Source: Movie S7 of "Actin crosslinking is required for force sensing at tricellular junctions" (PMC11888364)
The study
The authors ask how the actin cytoskeleton at tricellular junctions (points where three cells meet) responds to mechanical force in the epithelium of living Drosophila embryos during axis elongation (stage 7-8), and test the actin crosslinker Fimbrin.

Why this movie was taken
A laser was used to ablate the apical cortex of one cell, a method for raising tension locally at its junctions. The embryo is a Fimbrin null mutant. Left panel, cyan: myosin-II-mCherry, the motor protein. Right panel, magenta: Spider-GFP, a membrane marker, same field. Each panel is about 20 x 20 µm. The printed clock runs from 0 s, the time of maximal apical area of the ablated cell after ablation, to 170 s; 18 frames, about 10 s apart. The ablated cell is not marked in the frames.

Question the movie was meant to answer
What happens to the ablated cell's shape and to myosin-II at its tricellular junctions over time after ablation, without Fimbrin?

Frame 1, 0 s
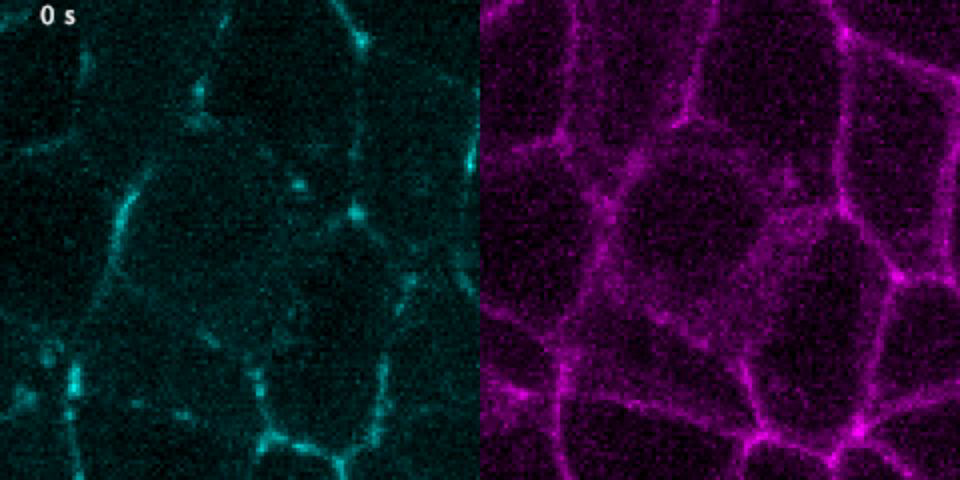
The germband epithelium of this embryo is a sheet of cells joined by apical adherens junctions, where myosin-II pulls on actin to exchange neighbours and elongate the body axis. Three cells' contractile edges meet at each tricellular junction, so these vertices bear concentrated load; Fimbrin, which bundles actin filaments, is the candidate reinforcement and should be absent here. Ablating one cell's apical cortex removes its inward pull, so neighbours stretch it open; known wound responses then rebuild actomyosin, and recovery would load its vertices.

At the start of the clock, the wounded cell is by definition at its widest. It is probably the large rounded cell at the centre, because its Spider-GFP outline is broad and hazy where uninjured neighbours have thin, sharp edges. That haze may be membrane tilted or pulled out of the focal plane, or damaged by the laser. Myosin-II is patchy around this cell: a strong cable lines one side, isolated spots sit near some vertices, and much of the remaining margin and the apical surface carry little. Intact edges nearby still hold myosin, so the surrounding tissue can probably keep pulling. Whether the cell recontracts, and whether myosin stays at its vertices, remains to be seen.

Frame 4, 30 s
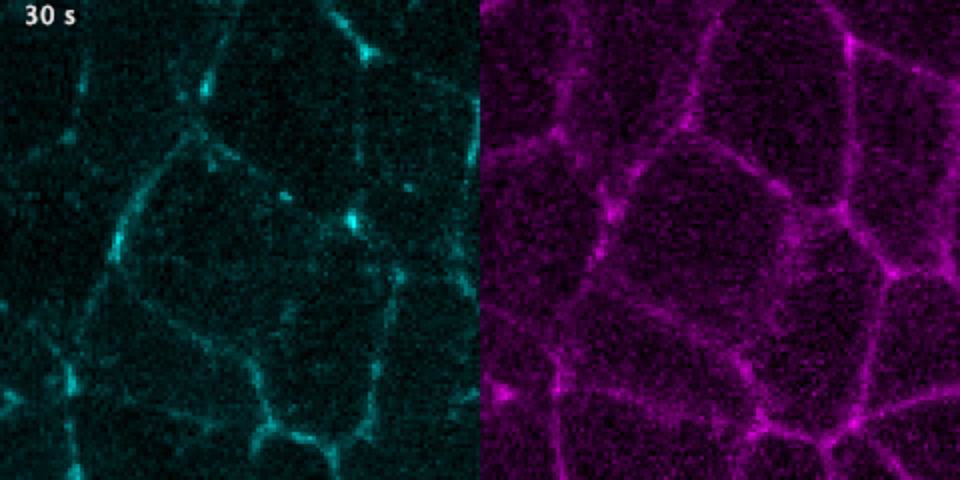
The wounded cell is re-forming a defined, tensed margin before it has clearly shrunk. Over 30 s its hazy, rounded Spider-GFP outline sharpens into straighter edges meeting at corners, while its apical area stays roughly the same. Straight edges suggest that tension is returning along the junctions, although membrane coming back into the focal plane could contribute to the sharpening. Repair is uneven: the edge facing its elongated neighbour is still broad and diffuse.

Myosin-II returns to the margin at the same time. The strong cable now runs as a fainter line up to the next vertex, and thin, beaded myosin lines appear along two edges that carried only isolated spots. Motors are probably being recruited onto newly assembled cortical actin, by the cell itself, its neighbours or both, since the two cortices cannot be resolved here. Myosin remains concentrated at a nearby vertex, with no clear loss or separation at vertices so far, so any Fimbrin requirement may emerge only as load builds.

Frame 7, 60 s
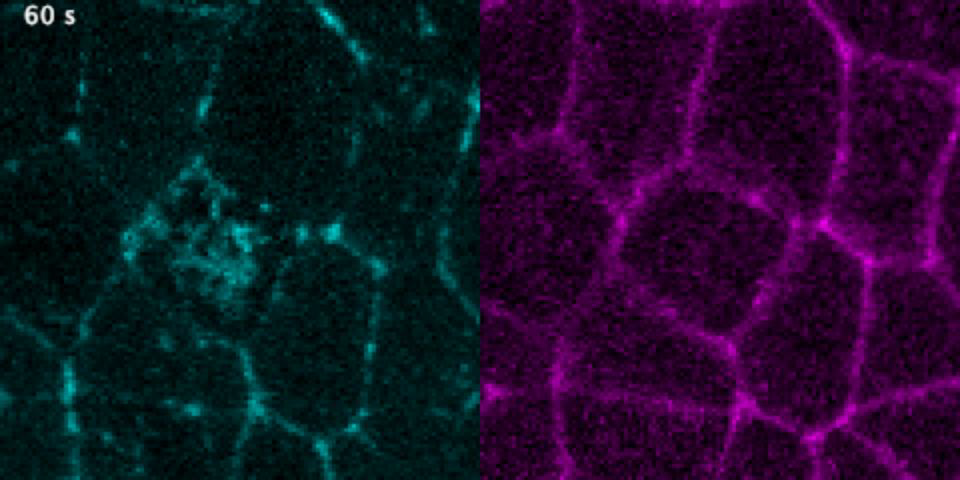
The wounded cell shifts from rebuilding its margin to contracting its apical surface. Little apical myosin-II is visible at 40 s, but by 50 s a coarse meshwork spans part of the apical face, and by 60 s it is denser. Probably new cortical actin, with Rho-driven motor activation, lets myosin assemble across the damaged surface. Contraction has begun: the Spider-GFP outline encloses roughly 50 µm² at 30-40 s and 36 µm² at 60 s, and its upper vertex has moved inward. The edge facing the elongated neighbour is now defined, while other edges remain hazy, perhaps from membrane folding or tilting as the apex narrows.

Myosin along the margin becomes less continuous. The strong side cable breaks into clumps, and the two recently formed lines shrink to segments near the upper and lower vertices. At the cell's own right-hand vertex, however, a faint patch at 40 s becomes a distinct myosin spot by 50-60 s, allowing for a constant 0.4 µm offset between the two channels. A neighbours' edge about 1.2 µm long separates this vertex from the brighter one beyond it. The meshwork sits inside the membrane, with a gap along the lower margin. That gap could reflect weak anchoring without Fimbrin or simply redistribution to the apical surface, but this vertex is gaining myosin as contraction starts.

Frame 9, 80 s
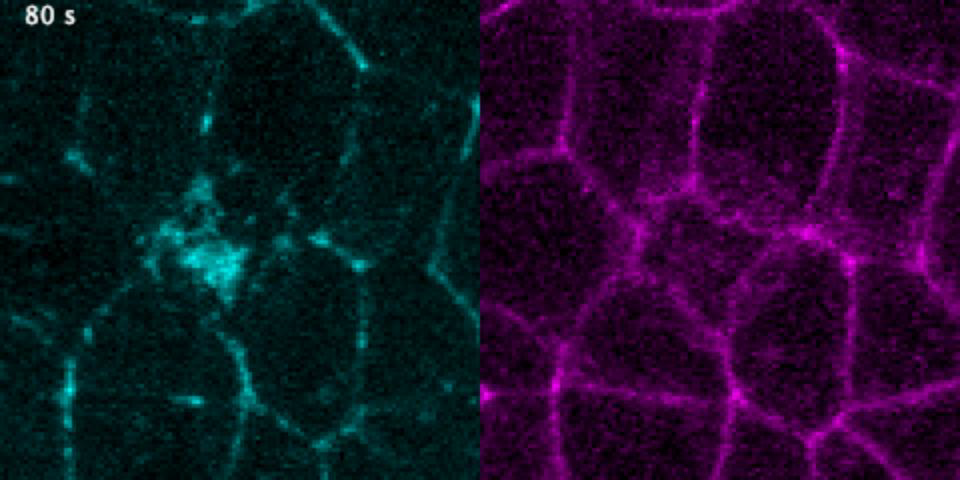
The wounded cell is now contracting strongly, probably because its apical myosin-II network is pulling itself together. The open meshwork shrinks and brightens at 70 s, then becomes a compact mass in the lower middle of the apex by 80 s. Over the same 20 s the area inside the Spider-GFP outline falls from about 36 to 21 µm². Myosin density roughly doubles, but total apical myosin rises only by about a sixth, so most of the brightening comes from packing existing motors closer together, with modest net recruitment early on.

The shape change is uneven. The lower-right neighbour bulges inward, bowing their shared edge and leaving the wounded cell with a tapering arm toward its right-hand vertex. The hazy membrane along these edges probably reflects tilt as the neighbours' apices are drawn in.

Myosin strands still reach the upper vertex and the left margin, but only faint, scattered spots lie in the arm between the mass and the right-hand vertex. That is compatible with a weak link there. The cell's own right-hand vertex nevertheless keeps its myosin spot, about 1.1 µm short of the neighbours' brighter vertex, although myosin of all three adjoining cells could contribute to it. The membrane corners remain joined, so myosin withdrawal from that vertex is not established.

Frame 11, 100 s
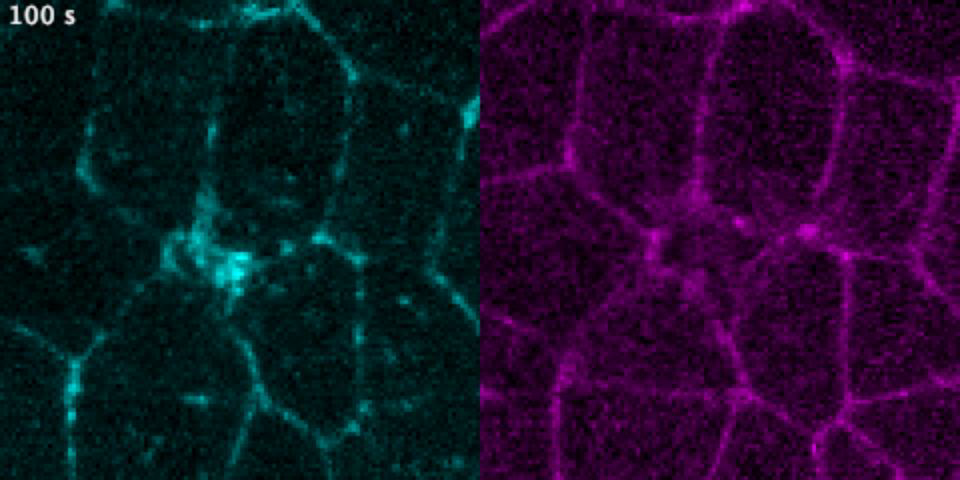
The wounded cell keeps constricting, but more modestly than over the preceding 20 s: its apical area falls from about 21 to 15 µm². Its left-hand edge moves inward, and the neighbours' apices crowd further into its place. Total apical myosin-II has passed its peak and is about a fifth lower by 100 s, so net loss of motors begins while the cell is still shrinking. Density stays high only because the apex is getting smaller.

The myosin mass changes from a broad clump into an unevenly bright, angular network. By 100 s this network has a small open loop at the left, a dense knot near the lower margin and an arm to the upper vertex, where it meets the myosin of the neighbours' shared edge. The network may be bearing load between opposite sides of the cell.

Toward the right, faint beads now run from the network to the persistent spot at the cell's own right-hand vertex, and the neighbours' brighter vertex lies just beyond. This weakens the earlier suggestion of poor attachment there, although the beads could lie on the lower-right neighbour's edge. A thin strand also descends toward the lower vertex at 90 s and is dimmer at 100 s, where hazy membrane leaves the exact contact unresolved. Lasting myosin separation from vertices is still not evident.

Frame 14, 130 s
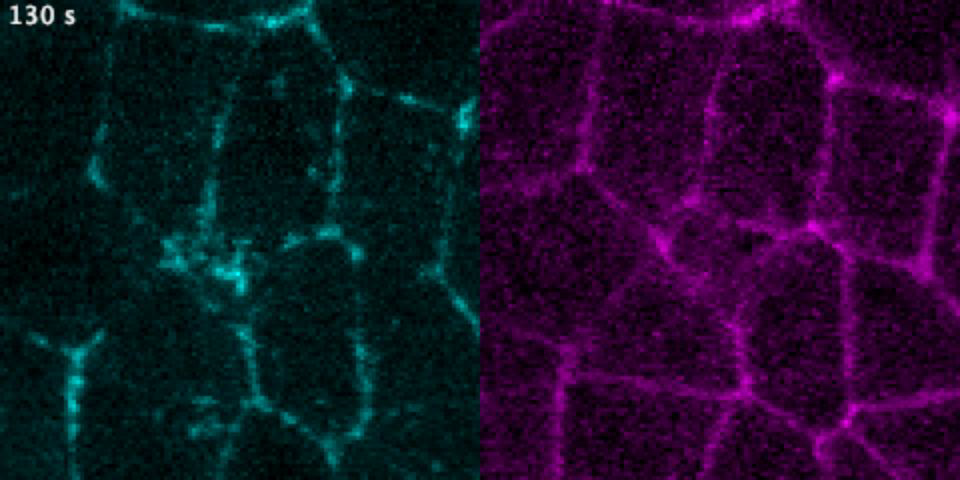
The wounded cell's contraction nears a stall as its apical myosin-II network thins. The network still has its loop and dense knot at 110 s, dims at 120 s, and is a looser set of clumps by 130 s, when total apical myosin is less than half its peak. Distant junctions do not dim, so this is not bleaching. Motors are probably leaving the cortex faster than they are recruited, as in known pulsed apical contraction, although tearing under load could loosen the network too. Area falls only from about 15 to 13 µm² over 30 s, the Spider-GFP margin sharpens, and the lower-right neighbour no longer bulges further inward.

Myosin along the edge between the left-hand and lower-left neighbours largely disappears near the wounded cell by 120 s, leaving a stub at its far end. On the right, myosin stays at the wounded cell's own vertex and links it to the neighbours' vertex beyond, but from 120 s a gap of somewhat under 1 µm parts that vertex from the central network. A gap also separates the network from the lower vertex. The wounded cell may thus be losing its apical link to vertices that themselves keep myosin, although general disassembly would look the same. The membrane vertices show no clear opening.

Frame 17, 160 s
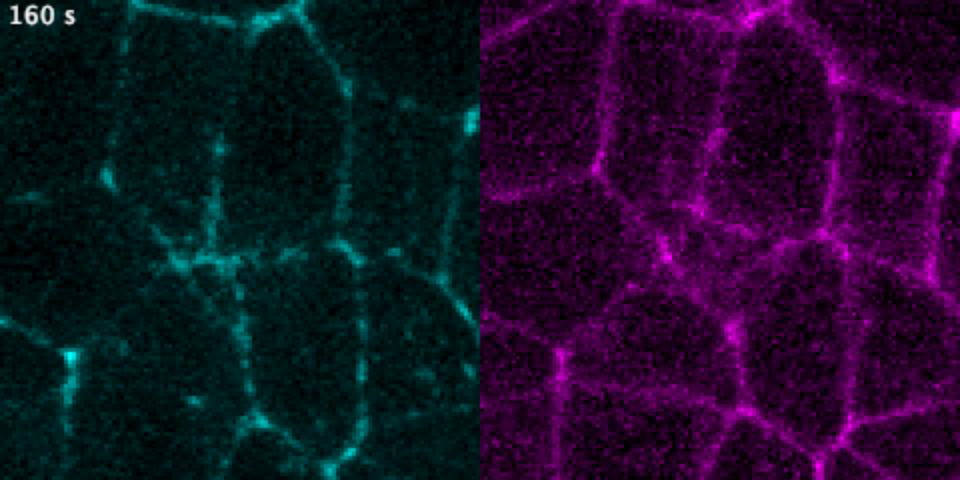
The wounded cell's apical myosin-II keeps declining, to about a third of its peak by 160 s, while the remainder is rearranged into strands. The clumps are still spread out at 140 s, narrow at 150 s, and by 160 s form a short central line with fine strands toward the cell's vertices. Probably weakly loaded motors leave while those on taut actin persist, aligning the network along lines of tension.

The gaps seen at 130 s partly close. At 140 s a continuous strand joins the network to the lower vertex, but by 160 s it is beaded and broken again. Beads also extend to the wounded cell's own right-hand vertex, which has kept its myosin spot, leaving only a small dip. These links are intermittent, which argues against complete, lasting detachment, though some strands may lie along hazy margins or in neighbours.

A new break lies farther out, on what is probably the neighbours' shared edge: it lengthens from about 1.3 to 1.9 µm as the wounded cell's corner draws away from the neighbours' vertex. Beside the left-hand vertex, myosin appears on the edge between the left-hand and upper neighbours, while the lower-left edge that lost it stays dim.

The Spider-GFP lower-left margin is a clear, continuous line at 140-150 s. Area falls only slightly, to about 12 µm², and the corners stay closed, so the network may now hold the cell's shape more than shrink it.

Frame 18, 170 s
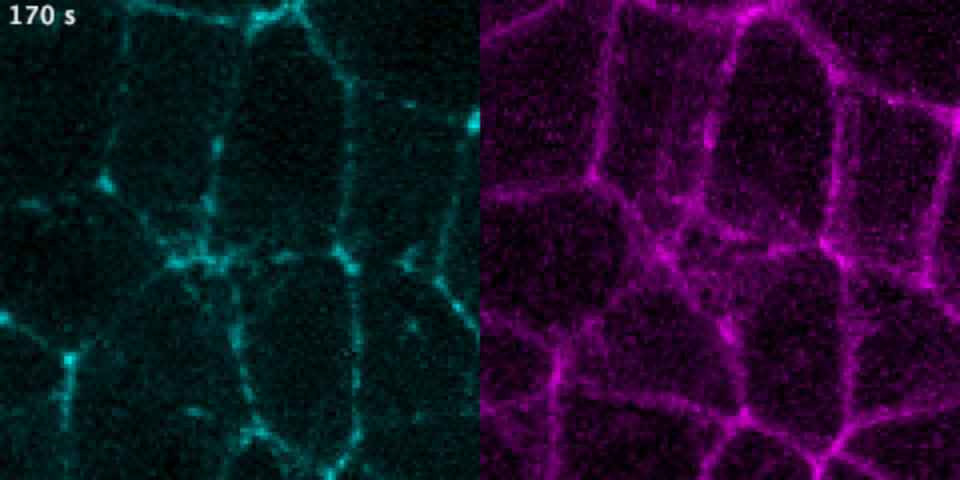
The wounded cell ends the movie small and contracted but not closed, at about 11 µm² or a fifth of its starting area. Its constriction has still not resumed: over the last 10 s its Spider-GFP corners keep nearly the same spacing and remain joined.

Myosin-II keeps its central line, now clumpier and dimmer, while the strands to the upper and lower vertices thin further. At the right, a spot remains at the wounded cell's own vertex, but the myosin-poor stretch between it and the neighbours' vertex widens to about 1.3 µm. Spider-GFP still runs across that stretch, so it is probably a lengthening edge between neighbours rather than a torn junction. The edge between the left-hand and upper neighbours still carries myosin, slightly more continuously than 10 s earlier. Tension might be passing into such junctions, but myosin alone cannot show that.

Overall, this cell rebuilds apical myosin, contracts, then stalls as most of that myosin is lost. Apical links to its vertices repeatedly thin, break and partly re-form, while the vertices themselves keep some myosin. Durable anchoring of the apical network is not shown, but neither is permanent detachment. Attributing that instability to missing Fimbrin needs wild-type comparison and many cells.

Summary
The germband epithelium balances contractile cells against one another, with myosin-II pulling on actin joined through adherens junctions and tricellular vertices. Ablating one cell's apical cortex leaves that cell stretched at 0 s, with a hazy Spider-GFP outline and patchy myosin around it. Its margin straightens by 30 s as thin myosin lines return, suggesting that tension is being restored. From 50 s an apical myosin meshwork appears while the marginal lines break up and a myosin spot forms at the cell's right-hand vertex. Between 60 and 80 s this meshwork condenses, the apex shrinks from about 36 to 21 µm² and the lower-right neighbour bulges inward. Total apical myosin then declines while the cell is still shrinking. Constriction slows by 100 s and nearly stalls by 130 s, when less than half the peak myosin remains. The remainder narrows by 160 s into strands radiating toward the vertices. At 170 s the cell is small but still open. Probably, repair rebuilds contractile cortex across the apex, and contraction stops when motors leave, anchorage slips or the neighbours resist.

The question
The movie answers this partly. The shape response is clear: the ablated cell, identified by inference, changes from broad and rounded (about 60 µm² at 0 s, its hazy edge making this approximate) to small and angular (15 µm² at 100 s), then creeps down to about 11 µm² at 170 s. Myosin at its own right-hand vertex gathers by 50-60 s and persists, more dimly, to the end. What changes is the link from the apical network: beads reach that vertex at 100 s, a gap opens by 120-130 s, and beads nearly bridge it by 160 s. The link to the lower vertex is continuous at 140 s and broken again by 160 s. Connections therefore look intermittent, with no lasting withdrawal from every vertex and no visible membrane opening. The clearest change is loss of the apical pool, to about a third of its peak by 160 s, while distant junctions do not fade. In the matching wild-type film, the ablated cell builds its dense apical myosin later, by about 100-110 s, and keeps it bright to 170 s. That contrast fits a less stable network without Fimbrin, but it is one cell of each genotype, vertex myosin may belong to neighbours, and actin is unlabelled.

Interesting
1. As the apical meshwork appears at 50-60 s, marginal myosin becomes discontinuous even as a spot strengthens at the right-hand vertex. Junctional and apical cortex may compete for motors or Rho activation. The coincidence is clear, but exchange between pools is a guess. Photoconverting junctional myosin, alongside a Rho activity sensor, would test it.

2. Constriction is lopsided: the lower-right neighbour bulges inward by 80 s, leaving a tapering arm toward the right-hand vertex. That vertex later draws away from the neighbours' next vertex, their probable shared edge lengthening from about 1.2 µm at 100 s to 2.1 µm at 170 s. Weaker tension on that side, or higher pressure or softer cortex in the neighbour, could explain the bulge. I am fairly sure of the shape, not the cause. Cutting opposite edges and comparing recoil, with z-stacks to exclude tilt, would help.

3. The network condenses, loses myosin from about 80-90 s, loosens and becomes star-shaped by 160 s, with little further area loss after 130 s. This could be a single pulse ending, with load-guided alignment of what remains, or repeated slippage at anchors. Confidence is good for the loss and the remodelling, and low for mechanism. Faster imaging of myosin, actin and Rho activity, with strand cutting in mutant and wild-type cells, could separate these.

